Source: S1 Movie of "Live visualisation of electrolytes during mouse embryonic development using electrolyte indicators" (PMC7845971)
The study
The authors load live mouse embryos, made by in vitro fertilisation (B6D2F1 oocytes, ICR sperm), with fluorescent indicators for sodium or potassium and image them by confocal microscopy from morula to hatching, with or without the Na+/K+ ATPase inhibitor ouabain.

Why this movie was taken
To follow the sodium indicator CoroNa Green AM after it is added to an embryo at the blastocyst stage or later (outer trophectoderm cells, inner cell mass and a fluid-filled blastocoel). The dye enters cells as an AM ester, is released by esterases inside, and fluoresces more brightly on binding sodium (green). Left: green over the transmitted-light image, apparently; right: green alone. The caption mentions no ouabain. Images were taken every 30 s from 3 to 40 min after adding the dye, then edited into a movie; no clock or scale bar is visible in the two frames seen. The embryo's position differs between these frames.

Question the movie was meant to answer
How does the green signal change over time after the dye is added, and where in the embryo does it appear?

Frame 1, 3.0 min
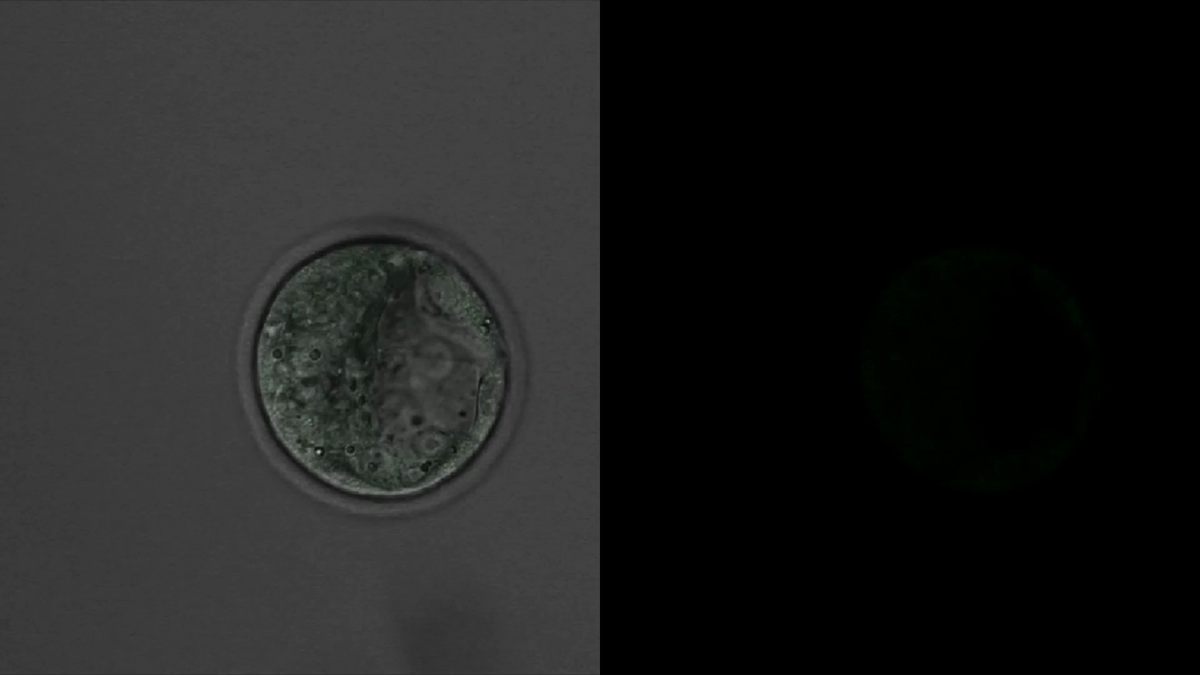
This is a mouse blastocyst still inside its zona pellucida: an outer trophectoderm epithelium encloses the inner cell mass and a fluid-filled blastocoel. The cavity takes up somewhat less than half of this section, with thin trophectoderm curving around its far side. The thick cellular region opposite probably contains the inner cell mass, though single cells cannot be assigned here. The embryo fills the zona with almost no gap, as expected once fluid has begun to expand it.

Other work shows how the cavity forms. Trophectoderm Na+/K+ ATPase, concentrated on basolateral membranes, exports sodium toward the cavity, water follows partly through aquaporins, and tight junctions limit leakage. Cytosolic sodium is thereby kept low, while blastocoel fluid is sodium-rich.

CoroNa Green AM must enter cells and be cleaved before it reports sodium, so early brightness reflects dye loading as well as sodium. At 3 min the signal is barely detectable, faintly outlining the cellular part of the embryo, while the blastocoel is dark. Cells have probably only begun to accumulate cleaved dye. The dark cavity does not mean low sodium; little active indicator may have reached it. The movie can now test whether signal builds only in cells or also appears in the cavity.

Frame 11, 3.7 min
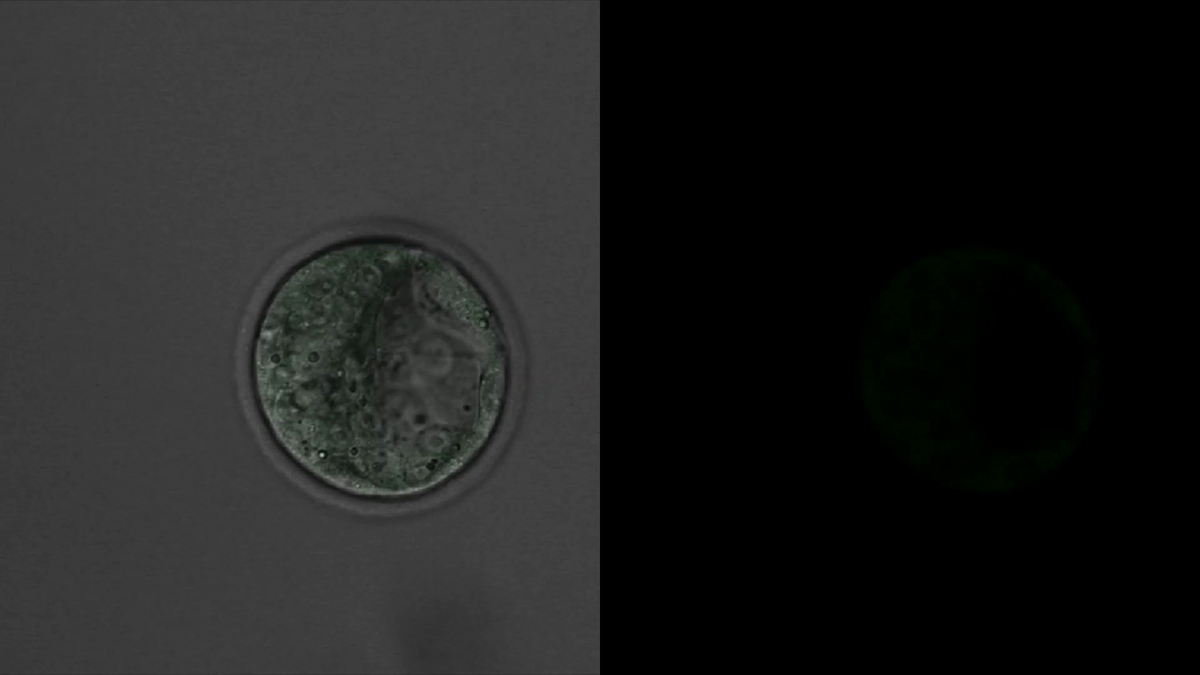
The embryo's cells are beginning to accumulate active CoroNa Green. The still-faint signal rises by about a third over these 40 s or so, across the thick cellular region and in the trophectoderm around the cavity, while the blastocoel stays dark. Esterases in the cytoplasm are probably cleaving incoming AM ester and holding back the charged dye, so each cell's brightness climbs even if its sodium is constant. A real rise in cytosolic sodium could look the same, but nothing here calls for one: no ouabain is mentioned, and the cavity keeps its size and outline, with no sign that the epithelium has leaked or collapsed.

The signal appears in the mural trophectoderm as well as the thicker side, so uptake is not confined to one pole. Whether inner cell mass cells are loading too cannot be told, because trophectoderm also covers them. The dark cavity fits esterase-released dye being held inside cells, but any weak signal there could lie below what the display shows.

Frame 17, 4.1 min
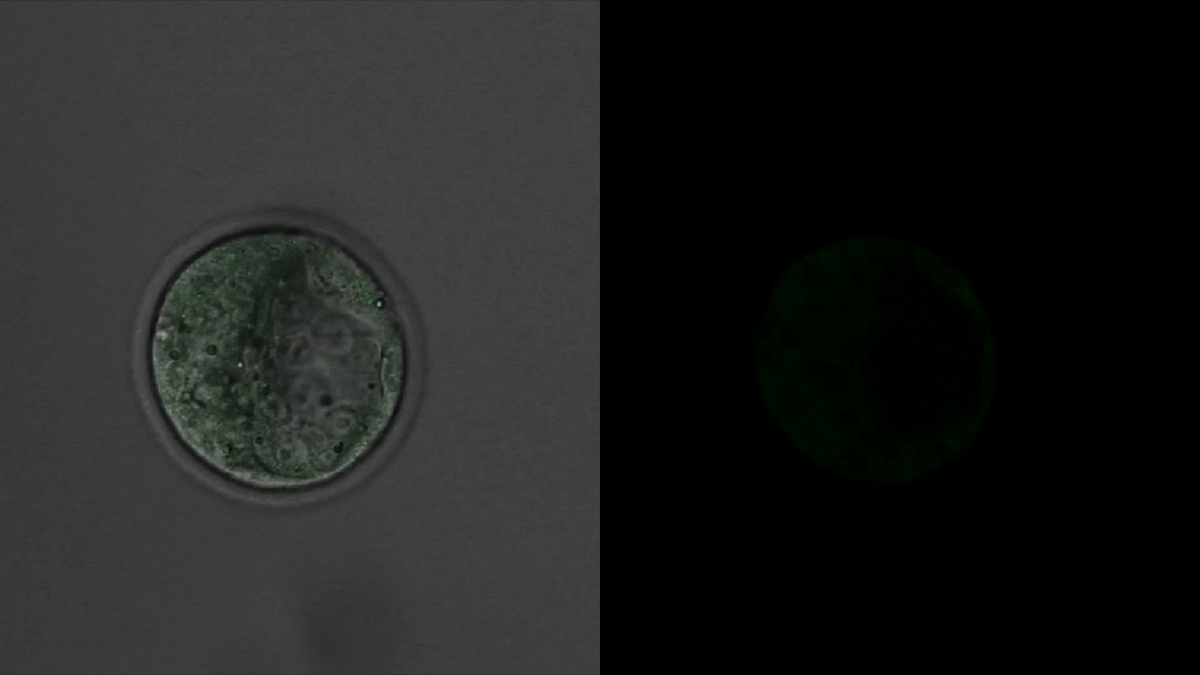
The embryo's cells load CoroNa Green quickly: over these 24 s or so the signal in the thick cellular region rises by about two thirds, and the trophectoderm rim around the blastocoel brightens with it. Such a rise across both sides of the embryo fits dye entry and esterase cleavage throughout the cells. A shared rise in cytosolic sodium could look similar. A short stretch of mural trophectoderm, where a cell body seems to bulge toward the cavity, stands out most, probably because its thicker cytoplasm puts more dye into the section.

The blastocoel remains by far the darkest part, but it now lifts just off black, to roughly a fifth of the cells' level. Either a little light from the loading trophectoderm above and below or a first trace of active dye in the fluid would give this. The embryo is carried sideways by about two fifths of its diameter and the focus shifts, so part of the rise could be a better-placed section. The trophectoderm shows no retraction from the zona, and nothing suggests loss of its seal.

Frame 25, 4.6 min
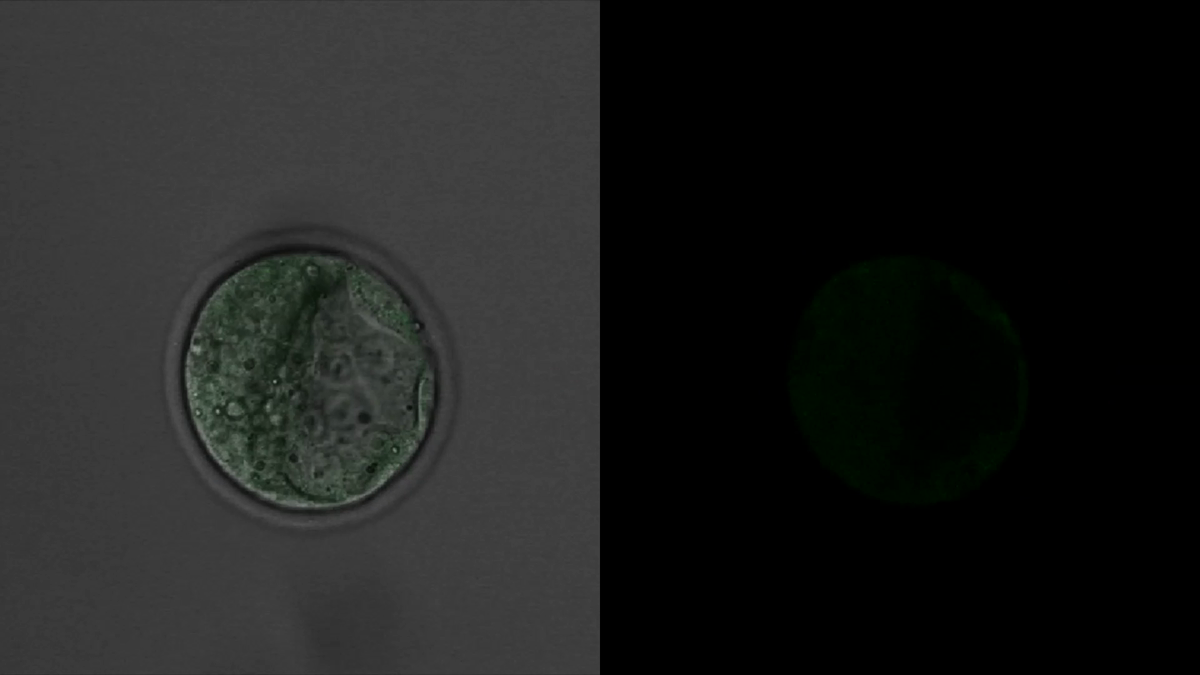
CoroNa Green loading slows to a small gain, about a tenth over these 30 s or so, in the thick cellular region, and the blastocoel stays dark, far below the cells. Cleaved dye is probably still accumulating. The mural patch that stood out at 4.1 min is now no brighter, and if anything less distinct, so its prominence was probably at least partly a matter of section rather than higher sodium in one cell.

The embryo and its zona are carried together by a fraction of their diameter while the focus shifts, bringing different droplets and the lines crossing the cavity into sharper view. Those lines are probably borders of trophectoderm cells above or below the cavity, not cells within it. The cavity keeps its size and the trophectoderm stays against the zona, so the epithelium still appears to hold its fluid.

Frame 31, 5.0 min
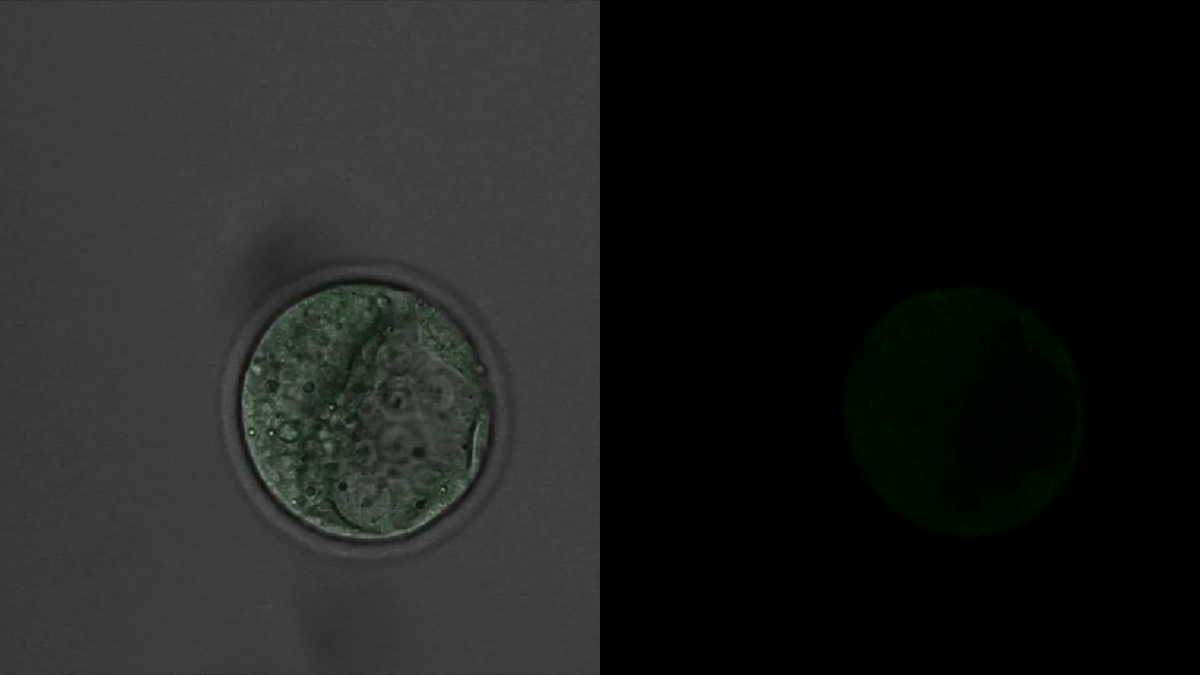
The embryo's cells continue to accumulate active CoroNa Green, gaining nearly a fifth over these 24 s or so in the thick cellular region, although a change in focus could account for some of it. The blastocoel is still the darkest part, at about a third of the cells' level, but it too has risen slightly and its boundary in the sodium signal is less crisp. Trophectoderm above or below the cavity entering the optical section could produce both; a little active dye in the fluid is an alternative.

Several rounded profiles with dark centres now stand out over the cavity; they may be nuclei with nucleoli in that overlying or underlying trophectoderm, though vesicles are possible. The embryo and zona are carried together by about a quarter of an embryo diameter, with droplets keeping their arrangement, so this is passive drift of the sample. The cavity is not collapsing.

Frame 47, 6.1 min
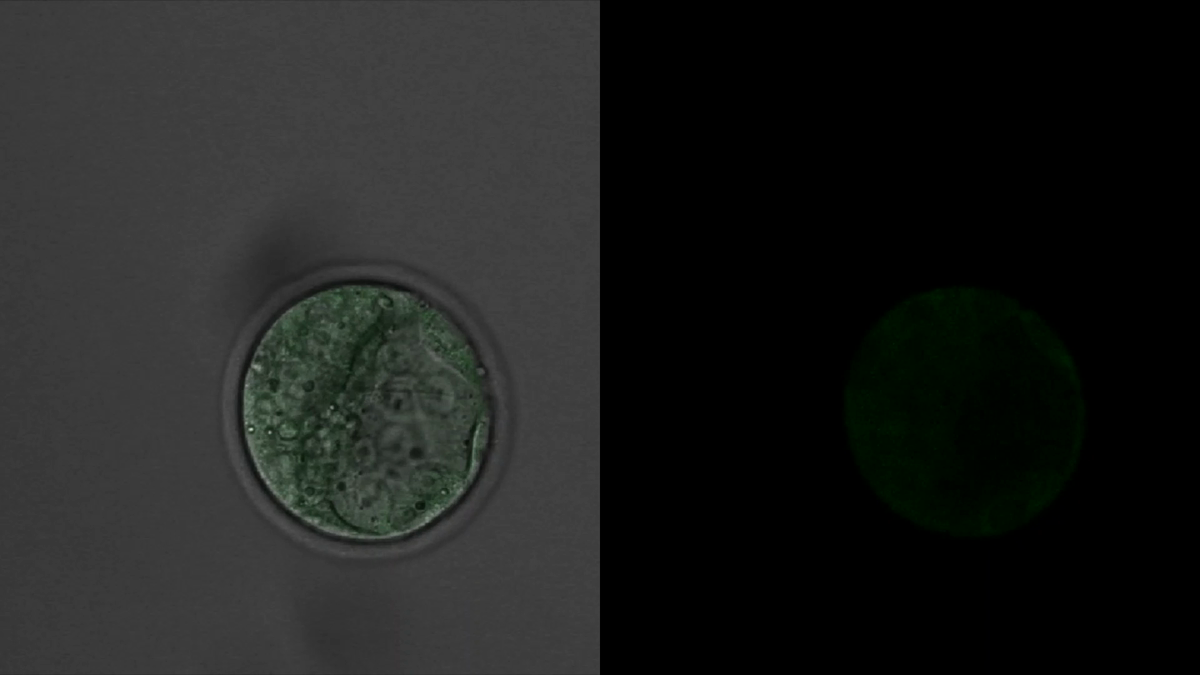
Active CoroNa Green signal is now building in the blastocoel as well as in the cells. Over this minute or so the thick cellular region gains about a sixth, and the trophectoderm rim, including the mural stretch singled out at 4.1 min, brightens too. The gain is spread around the embryo, which fits continued dye entry and esterase cleavage better than a sodium change in one cell, though a shared rise in cytosolic sodium would look similar.

The blastocoel remains the dimmest region, but its signal rises by more than half and gains at least as much as the cells do. Nuclei-like profiles of overlying or underlying trophectoderm still lie across the cavity, so some light may come from those cells. Stray light from cells should rise less than the cells themselves, however, so a little active dye is probably reaching the fluid already, where high sodium would make it fluoresce well. The embryo stays almost in place, and neither the cavity outline nor the trophectoderm's contact with the zona changes, so the epithelium shows no sign of losing its fluid.

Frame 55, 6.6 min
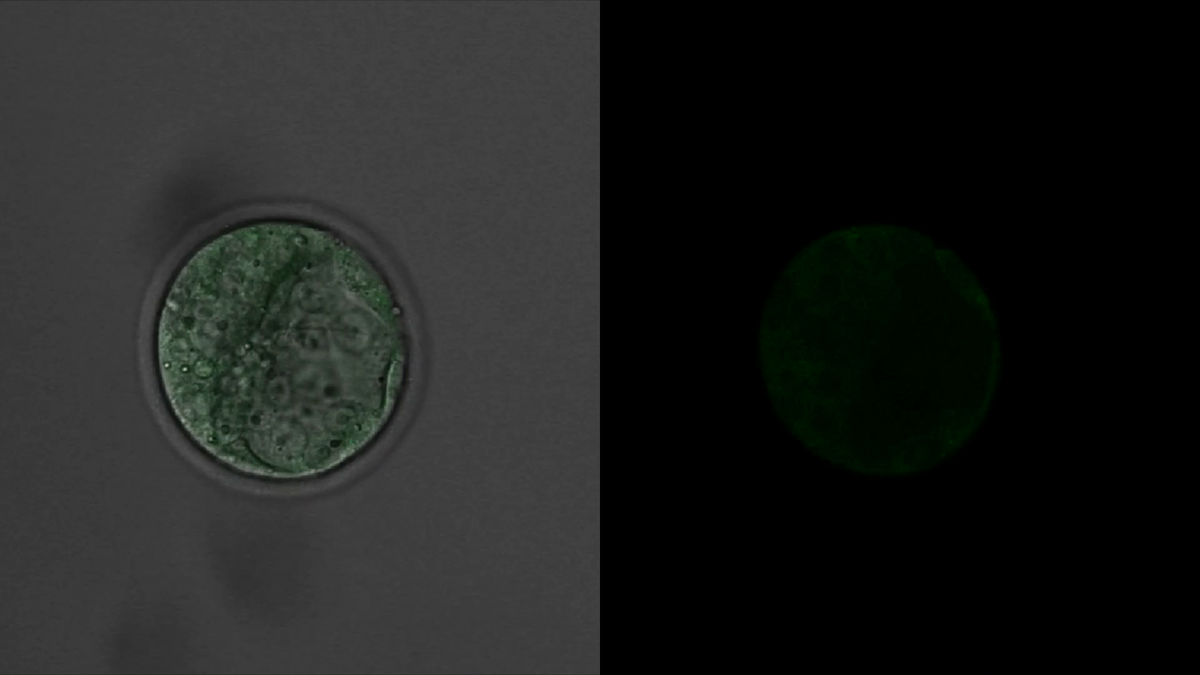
The blastocoel continues to gain CoroNa Green signal. Over these 30 s or so it rises by about two fifths, while the thick cellular region gains less than a tenth, so the cavity, still the dimmest part, comes closer to the cells. Overlying or underlying trophectoderm, whose nuclei-like profiles still lie across the cavity, may add light, and a slight change of focus may contribute. A gain larger than that of the cells themselves nevertheless points to active dye in the fluid.

The cells look slightly patchy, and the mural trophectoderm is traced as a thin rim. Rounded dim areas among the cells could be nuclei holding less dye; smaller ones may be lipid droplets that exclude it.

Embryo, zona and nearby out-of-focus material shift together, so this is movement of the sample. The cavity keeps its outline and the trophectoderm stays against the zona, with no sign of fluid loss.

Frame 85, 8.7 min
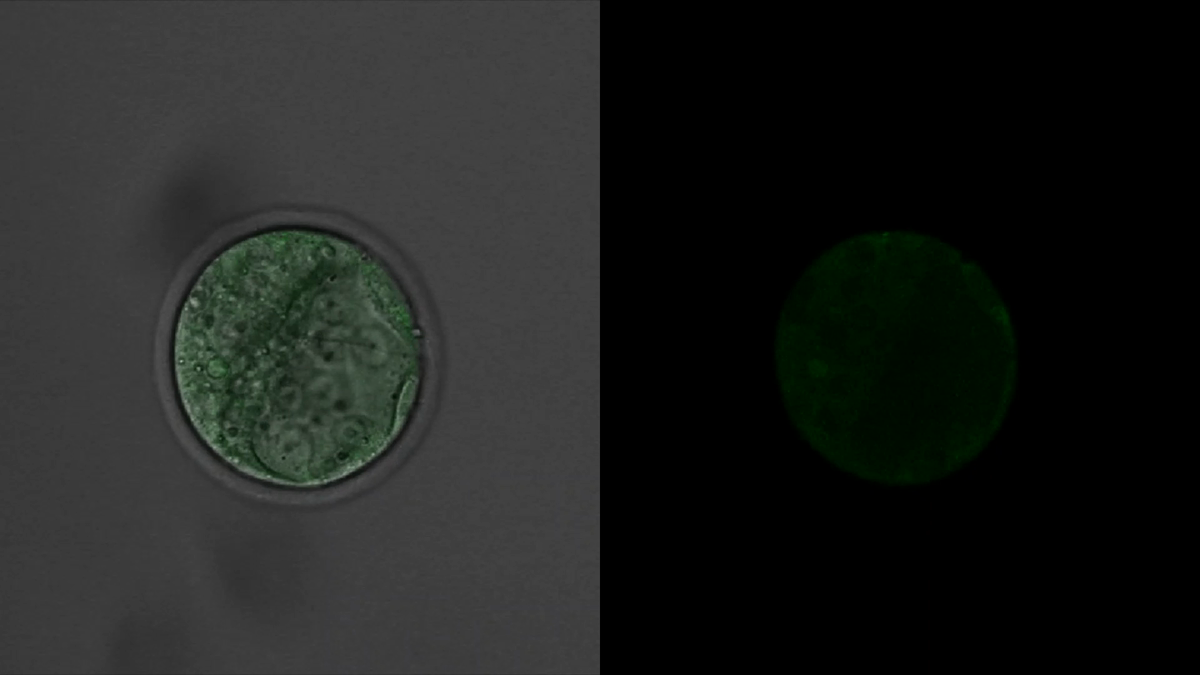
The embryo's cells and its blastocoel both accumulate active CoroNa Green over these two minutes, and the blastocoel gains faster. The thick cellular region brightens by about a quarter and the cavity by more than half, so the cavity reaches about three quarters of the cells' level. The absolute gain in the cavity exceeds that in the cells while the embryo lies almost still, so light from overlying or underlying trophectoderm cannot easily supply it. Dye is probably leaving the cells for the fluid, or ester is being cleaved there.

One cellular compartment also stands out. A round, sharply bounded body on the thick side, beside two small droplets, was already present at 6.6 min and becomes a distinct bright spot by about 7.6 to 8.7 min. At several micrometres across, it may be a vacuole or a cell fragment that concentrates dye or holds more sodium; brightness alone cannot separate these. The mural stretch noted at 4.1 min is again brighter and grainy, which suggests dye collecting unevenly, perhaps in vesicles.

The cavity outline holds and the trophectoderm remains against the zona, so the epithelium still appears to retain its fluid.

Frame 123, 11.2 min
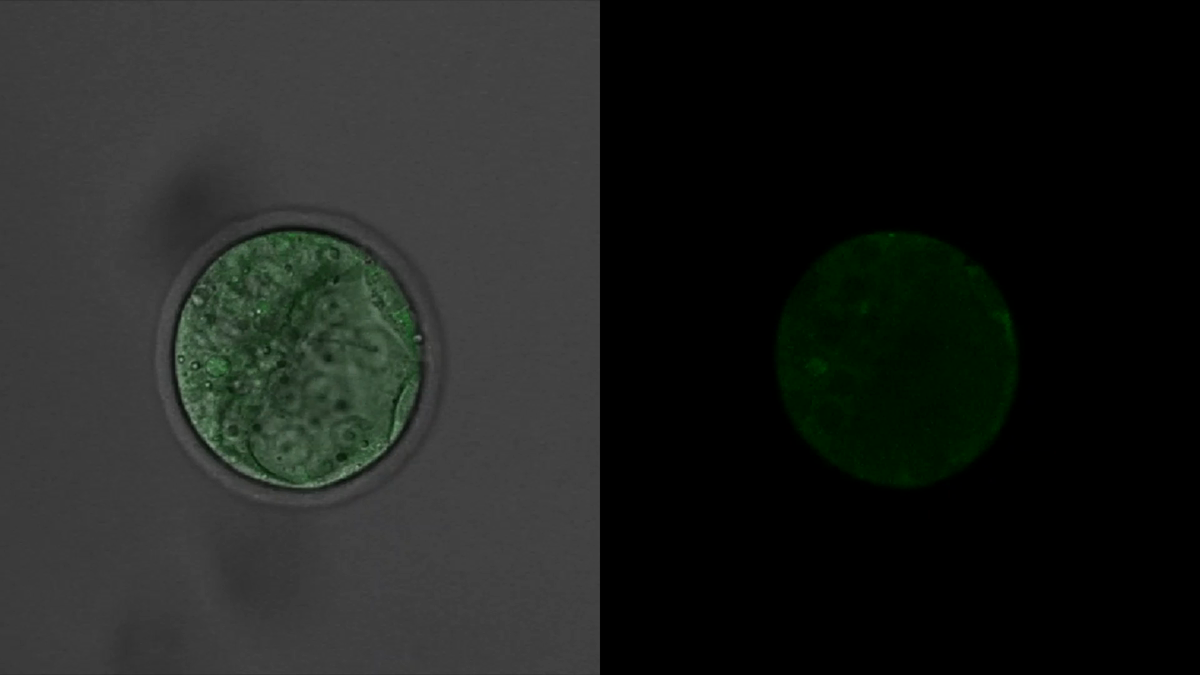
The blastocoel keeps catching up with the cells as active CoroNa Green accumulates in both. Over these two and a half minutes its signal rises by nearly half while the thick cellular region gains about a quarter, so the cavity is now only slightly dimmer than the cells. The cavity gains more than the cells in absolute terms as well, and focus and position barely change. Active dye in the sodium-rich fluid is therefore the likelier source, with loading trophectoderm above or below adding some light.

Inside the cells the dye becomes more unevenly distributed. The round body noted at 8.7 min brightens further and grainy points strengthen in the mural trophectoderm. A small cluster of bright points on the thick side, toward the cavity, is distinct only at the end, so it could partly reflect focus. Such spots probably mark vesicles or other compartments collecting dye, though locally higher sodium is possible. Rounded darker areas, each about a twelfth of the embryo's diameter, stand out against the brighter cytoplasm; their size suits nuclei holding less active dye. The cavity keeps its outline, so nothing suggests gross leakage or collapse.

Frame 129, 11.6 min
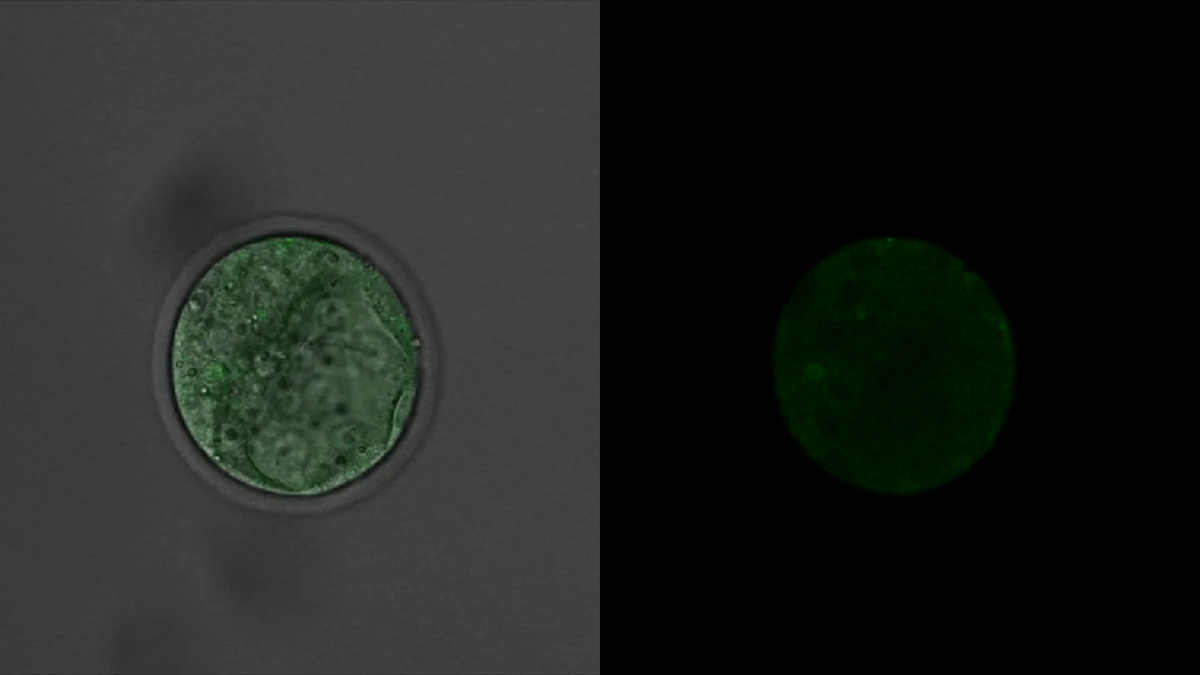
The embryo changes little over this half minute: active CoroNa Green in the cells stays about level, and the blastocoel edges up by only about a twentieth, remaining just below the cells. This fits the slow build-up in both compartments, though so small a step proves little by itself.

The round body on the thick side and the small cluster of points toward the cavity both persist as the embryo shifts slightly. The cluster is therefore probably a real group of dye-holding compartments rather than a momentary focus effect, though whether it holds more dye or more sodium is still open.

The mural trophectoderm stretch loses its continuous bright edge and breaks into separate grains. The loss appears together with the shift and a small change of focus, so a different slice through vesicle-containing cytoplasm explains it better than sodium leaving that cell. The cavity keeps its outline and the trophectoderm stays against the zona.

